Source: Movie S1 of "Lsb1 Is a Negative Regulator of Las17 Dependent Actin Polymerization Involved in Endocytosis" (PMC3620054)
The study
The authors work with budding yeast, Saccharomyces cerevisiae, and ask what two related SH3-domain proteins, Lsb1 and Lsb2, do in the cell. Both bind Las17, the yeast WASP homolog, which activates the Arp2/3 complex to polymerize actin. The authors use biochemical assays, fluorescence imaging and endocytosis tests.

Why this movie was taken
To observe Lsb1 in living cells at its normal expression level. Lsb1 carries three copies of GFP (green), integrated at its own chromosomal locus in wild-type BY4741 cells and driven by its own promoter; the triple tag gives a brighter signal than single GFP. Cells were incubated for 10 min at 30°C with FM4-64 (red), a lipophilic dye used to follow endocytosis, washed twice, and filmed in SC-his medium about 5 min after dye uptake. Single merged view, epifluorescence with a 100× objective, one image every 20 s; the file has 9 frames. No clock or scale bar is visible.

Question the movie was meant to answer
Where is the Lsb1-3xGFP signal in the cell, how does it behave over time, and how is the FM4-64 dye distributed?

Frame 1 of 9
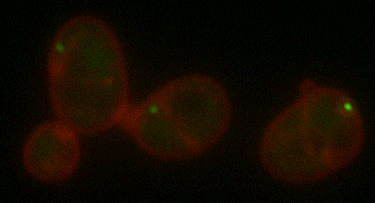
These budding yeast cells take up membrane at cortical actin patches, where Las17 activates Arp2/3 and the branched actin pushes a coated pit inward against turgor. Lsb1 binds Las17 through its SH3 domain, so the question is whether Lsb1 joins those patches or sits elsewhere. In other work, patch proteins appear at many sites, concentrated in growing buds, and each lasts from several seconds to a minute or two. FM4-64 provides the map: it inserts into the plasma membrane, is endocytosed, and passes through endosomes to the vacuole membrane.

At this moment Lsb1-3xGFP is concentrated in one compact punctum in each of the three larger cells, just inside the cell edge, over a weak diffuse signal that probably includes cytosolic Lsb1 and autofluorescence. The small round cell shows no punctum in this focal plane. Neither does the small bud-like outgrowth on the isolated cell, which argues against a typical polarized actin-patch pattern.

FM4-64 still outlines the plasma membrane, while internal patches and faint curved boundaries, probably endosomes and vacuole membranes, show that uptake is under way. In the isolated cell, the brightest Lsb1 punctum lies beside dye-stained internal material, so an endosomal association is possible, but one frame cannot establish it.

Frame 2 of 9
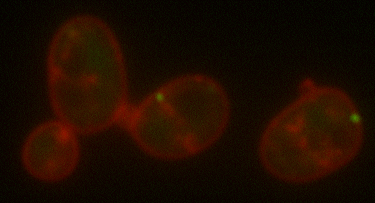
Lsb1 puncta appear mobile rather than anchored at fixed cortical sites. In the isolated cell and the middle cell, each still has one prominent punctum, but 20 s later it lies a short distance away and closer to the plasma membrane; in the isolated cell it now touches the membrane and is dimmer. If these are the same structures, they moved along and toward the cortex, whereas an internalizing actin patch would move inward. The interval is long enough, however, for one patch to disappear and another to form nearby.

A second, faint Lsb1 site has become detectable just inside the far end of the middle cell, so a cell can carry two sites at once. The large oval cell has lost its distinct cortical punctum, leaving only a faint, blurred spot nearer its tip on a weakly dye-stained internal patch. Lsb1 may have moved inward onto that membrane, dispersed or gone out of focus.

FM4-64-positive internal membranes have changed position and show more clearly in the isolated cell, probably through endosome movement and some focal change. Its Lsb1 punctum no longer has obvious dye-stained material beside it, which weakens the earlier suggestion of a stable endosomal association there.

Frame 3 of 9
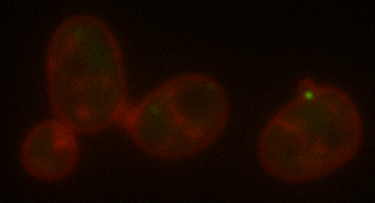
In the isolated cell, Lsb1 is now concentrated at the base of the small bud-like outgrowth. The former site at the cell's side is empty, and the new punctum is just as compact, with no obvious FM4-64 spot beneath it. If this is one structure, it travelled nearly half a cell length in 20 s, too far for a cortical patch internalizing in place. Endocytic vesicles do ride actin cables, but in other work they move from bud toward mother (PMC4775215), so arrival at a bud base would run against that flow. Loss at one site and new assembly at another remains possible. Since Lsb1 can reach the outgrowth's base, my earlier argument against polarized localization is weaker.

In the middle cell, the prominent punctum has faded to a blurred spot slightly farther inside, at almost exactly the place Lsb1 occupied at the start. That return suggests back-and-forth movement or two favoured sites rather than progressive internalization. Faint spots persist near its far end and at the large cell's tip.

FM4-64-positive internal membranes keep rearranging, with a distinct spot now low in the large cell, while the plasma membrane stays stained.

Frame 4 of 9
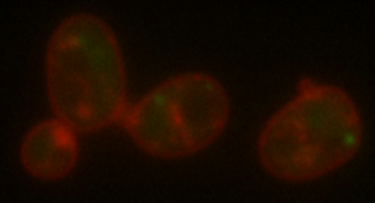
In the isolated cell, Lsb1 has left the base of the small outgrowth and is concentrated just inside the plasma membrane on the cell's far flank, well over half a cell width away. For four frames running this cell has shown one prominent punctum, which favours a single roaming structure over independent patches assembling in turn, though 20 s gaps still allow replacement. Moving away from the outgrowth would fit retrograde flow of actin cables, if that outgrowth is a bud. The punctum is dimmer and softer, probably partly from defocus, and has no distinct FM4-64 spot on it.

In the middle cell, the Lsb1 spot has sharpened slightly and swung back close to its position two frames ago, nearer the membrane. It thus appears to shuttle between two nearby positions. The faint spot at its far end has barely moved, so not all Lsb1 sites are equally mobile.

In the large cell, faint Lsb1 now forms a short bar whose one end overlaps a distinct FM4-64-stained compartment near the tip. Lsb1 may therefore join a dye-filled, probably endosomal membrane, although overlap in depth remains possible.

FM4-64 now marks a nearly straight internal boundary beside the dark compartment in the middle cell, probably vacuole membrane, while the plasma membrane remains stained.

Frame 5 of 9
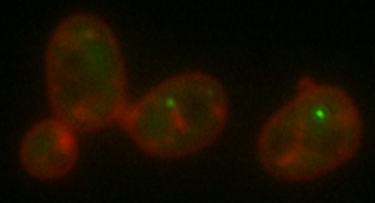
In the isolated cell, Lsb1 now sits well inside the cell outline, still as a single punctum. It has left the far flank and lies about a third of a cell length away, back toward the outgrowth. If this is the same structure, its reversal weakens my earlier idea of steady retrograde flow with actin cables, and back-and-forth transport or diffusive wandering fits better. It could be in the cytoplasm or at the cortex above or below the focal plane. Focus probably explains much of the brightening, and the faint surrounding ring is optical rather than a vesicle membrane.

In the middle cell, the Lsb1 punctum has sharpened and moved inward beside the end of an FM4-64-stained internal membrane. This raises a possible endosomal or vacuolar contact, but the two signals adjoin rather than coincide. The faint far spot has shifted only slightly.

In the large cell, faint Lsb1 again overlaps an FM4-64-stained compartment near the tip, now farther across it. A second successive overlap makes chance alignment less likely, and could reflect Lsb1 travelling with one endosome.

FM4-64 now marks a compact, elongated structure in the isolated cell, away from Lsb1. Concentrated Lsb1 thus marks only a few of the dye-filled compartments.

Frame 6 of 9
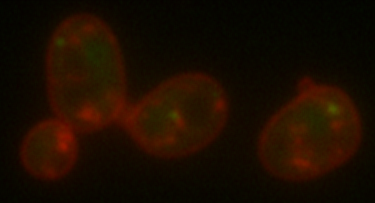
Lsb1 now meets endocytic membrane in two more cells. In the middle cell, its punctum has moved onto the end of the FM4-64-stained internal membrane it lay beside 20 s ago, and the two signals partly overlap. In the isolated cell, the single punctum has shifted a short way toward the cortex and carries some dye signal itself, with a separate Lsb1-free dye spot next to it. With the earlier overlap in the large cell, this favours an association with a subset of dye-filled, probably endosomal compartments. Both puncta are dimmer and softer, however, so chance overlap in depth remains possible.

The isolated cell's smaller step, after much longer ones, fits irregular movement better than steady directed transport.

In the large cell, Lsb1 is no longer seen on the dye-stained compartment at the tip. A distinct punctum lies just inside the plasma membrane beside the tip, close to where one sat at the start. Lsb1 may have moved back there, come into focus or newly assembled at a favoured site. The small round cell still shows none, despite its strongly stained internal membranes.

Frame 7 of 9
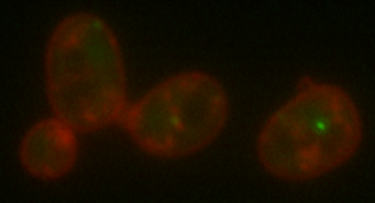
The isolated cell now holds Lsb1 at two sites, although one is only just detectable. The main punctum has moved inward from near the cortex by about a fifth of the cell's length, and is now bright, sharp and slightly elongated. Better focus probably explains much of the brightening; the elongation could be motion during the exposure or two unresolved structures. It no longer carries visible FM4-64, so the overlap I noted 20 s ago was either brief contact with a dye-filled compartment or chance alignment in depth. A second, very faint Lsb1 spot lies near the cortex on the side of the cell away from earlier sites. It may be newly assembling or coming into focus, and it weakens my reading of a single roaming structure.

In the middle cell, Lsb1 has slowed after several longer steps and still partly overlaps the end of the same stained internal membrane. This persistence makes an endosomal or vacuolar attachment there more plausible.

The large cell's distinct punctum has gone, and a fainter one lies across the same tip, through movement or replacement. FM4-64-stained compartments in the isolated cell have rearranged into a broader patch without concentrated Lsb1.

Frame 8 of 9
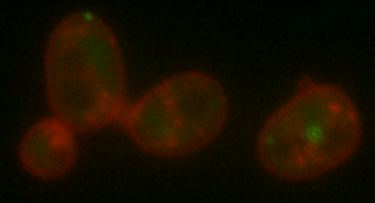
The isolated cell's second Lsb1 site strengthens while its main punctum shifts only about a tenth of the cell's length. The main punctum has blurred into a ring, which is defocus rather than a coated compartment, so it probably moved in depth. The fainter punctum, only just detectable 20 s ago, now lies near the cortex at the cell's far end, about a fifth of a cell length from the earlier spot. If it is the same structure, it moved along the cortex as it brightened; replacement or better focus is also possible. Two concurrent sites mean the earlier long jumps need not be one structure travelling.

In the middle cell, Lsb1 has disappeared from the internal membrane while its FM4-64 spots remain; only a faint, diffuse brightening remains elsewhere inside. The attachment I favoured there was therefore temporary, unless Lsb1 merely left focus.

In the large cell, a brighter punctum now lies at the plasma membrane of the tip, slightly outward from the fainter one, opposite to the inward path of an internalizing patch, though new assembly is possible.

FM4-64 marks separate, probably endosomal spots in the isolated cell, none with concentrated Lsb1.

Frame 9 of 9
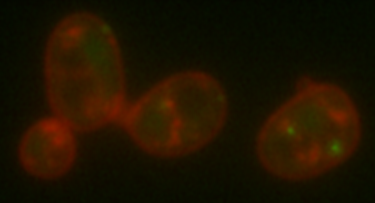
The isolated cell still carries two Lsb1 puncta, both now distinct, confirming that its second site is a real, persisting feature. The simplest pairing has each moving about a fifth of the cell's length: the main one toward the cortex, the fainter one inward while brightening. The old main position lies about equally far from both new ones, though, so their identities could be exchanged. The inner punctum now adjoins an FM4-64 spot; the outer has none.

In the middle cell, faint Lsb1 partly overlaps dye at the upper end of the internal membrane. The weak Lsb1 site at its far end is clear again after fading. It has been detectable since 20 s and has crept along the cortex by roughly a sixth of the cell's length. If it is one structure, it has far outlasted Las17 at an ordinary endocytic site, about 30 s in other work (PMC10011730). In the large cell, the bright tip punctum has gone and a weak one lies farther along the cortex, through lateral movement or replacement.

Over about 160 s, Lsb1 thus occupies a few, mostly mobile puncta that only intermittently meet dye-filled, probably endosomal or vacuolar membranes. FM4-64 still marks both plasma membrane and internal compartments, so its transit is incomplete.

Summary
In budding yeast, Las17 activates Arp2/3 to build branched actin, which pushes endocytic pits inward at cortical patches. Lsb1 binds Las17, but here it behaves unlike a typical set of polarized patches.

At 0 s, each of the three larger cells holds one compact Lsb1 punctum near the cell edge, over a weak diffuse signal. In the isolated cell, a single prominent punctum appears at the base of the small outgrowth (40 s), at the far flank (60 s) and well inside the outline (80 s). A second site is faintly detectable at 120 s, stronger at 140 s and distinct at 160 s, so the earlier long jumps could include replacement as well as movement.

In the middle cell, Lsb1 alternates between two nearby positions (0–60 s), moves inward and partly overlaps stained internal membrane at 100–120 s, is lost from it at 140 s, and returns faintly at its upper end at 160 s. A weak second site creeps along its far cortex from 20 s onward. In the large cell, faint Lsb1 overlaps dye-stained compartments near the tip at 60–80 s; cortical puncta then appear at successive places around the tip.

FM4-64 stays on the plasma membrane while internal compartments, probably endosomes and vacuole membrane, keep rearranging.

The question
The movie answers partly. Lsb1-3xGFP occupies few puncta per larger cell, usually one or two, both at the cortex and inside. Most change position between images; the faint one at the middle cell's far end moves only slowly (frames 2–9). FM4-64 marks the plasma membrane and internal compartments throughout. Lsb1 overlaps or adjoins a few of these (clearest in frames 4–7, also 9), but most lack concentrated Lsb1. The overlap is not dye leaking into the Lsb1 channel, since the brighter dye in the small cell gives no Lsb1 spot. The movie therefore supports mobile puncta with intermittent, possibly endosomal contact. With 20 s gaps, one focal plane and no actin marker, it cannot establish continuous tracks, compartment identity or association with actin patches.

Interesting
1. The diffuse Lsb1-channel signal is uneven, forming a broad, fairly stable zone in each larger cell, away from the darkest compartment. It could be nucleus, or cytosol excluded by the vacuole; autofluorescence is also possible. Confidence is moderate for the zone, low for its identity. A nuclear marker and an untagged strain would test this.

2. The small round cell shows no clear punctum in the frames, despite strong FM4-64 uptake into internal membranes. Visible Lsb1 puncta may not be needed for bulk uptake, or may depend on cell age or stage. Confidence is low: one cell, one plane. Z-stacks of many cells and FM4-64 uptake in *lsb1Δ* would test it.

3. Lsb1 puncta differ in mobility, with long displacements in the isolated cell but slow cortical creep, about a sixth of a cell length in 140 s, at the middle cell's far end. If that is one structure, it outlasts Las17 at ordinary endocytic sites, about 30 s in other work (PMC10011730). In the companion Lsb2-3xGFP movie, the one bright punctum stays beside a dark, probably vacuolar compartment throughout. Lsb1 may have two populations, such as persistent cortical and mobile endosomal ones. Confidence is moderate to low, given possible replacement. One-second imaging with Abp1 and endosome markers, with and without latrunculin A, would separate them.

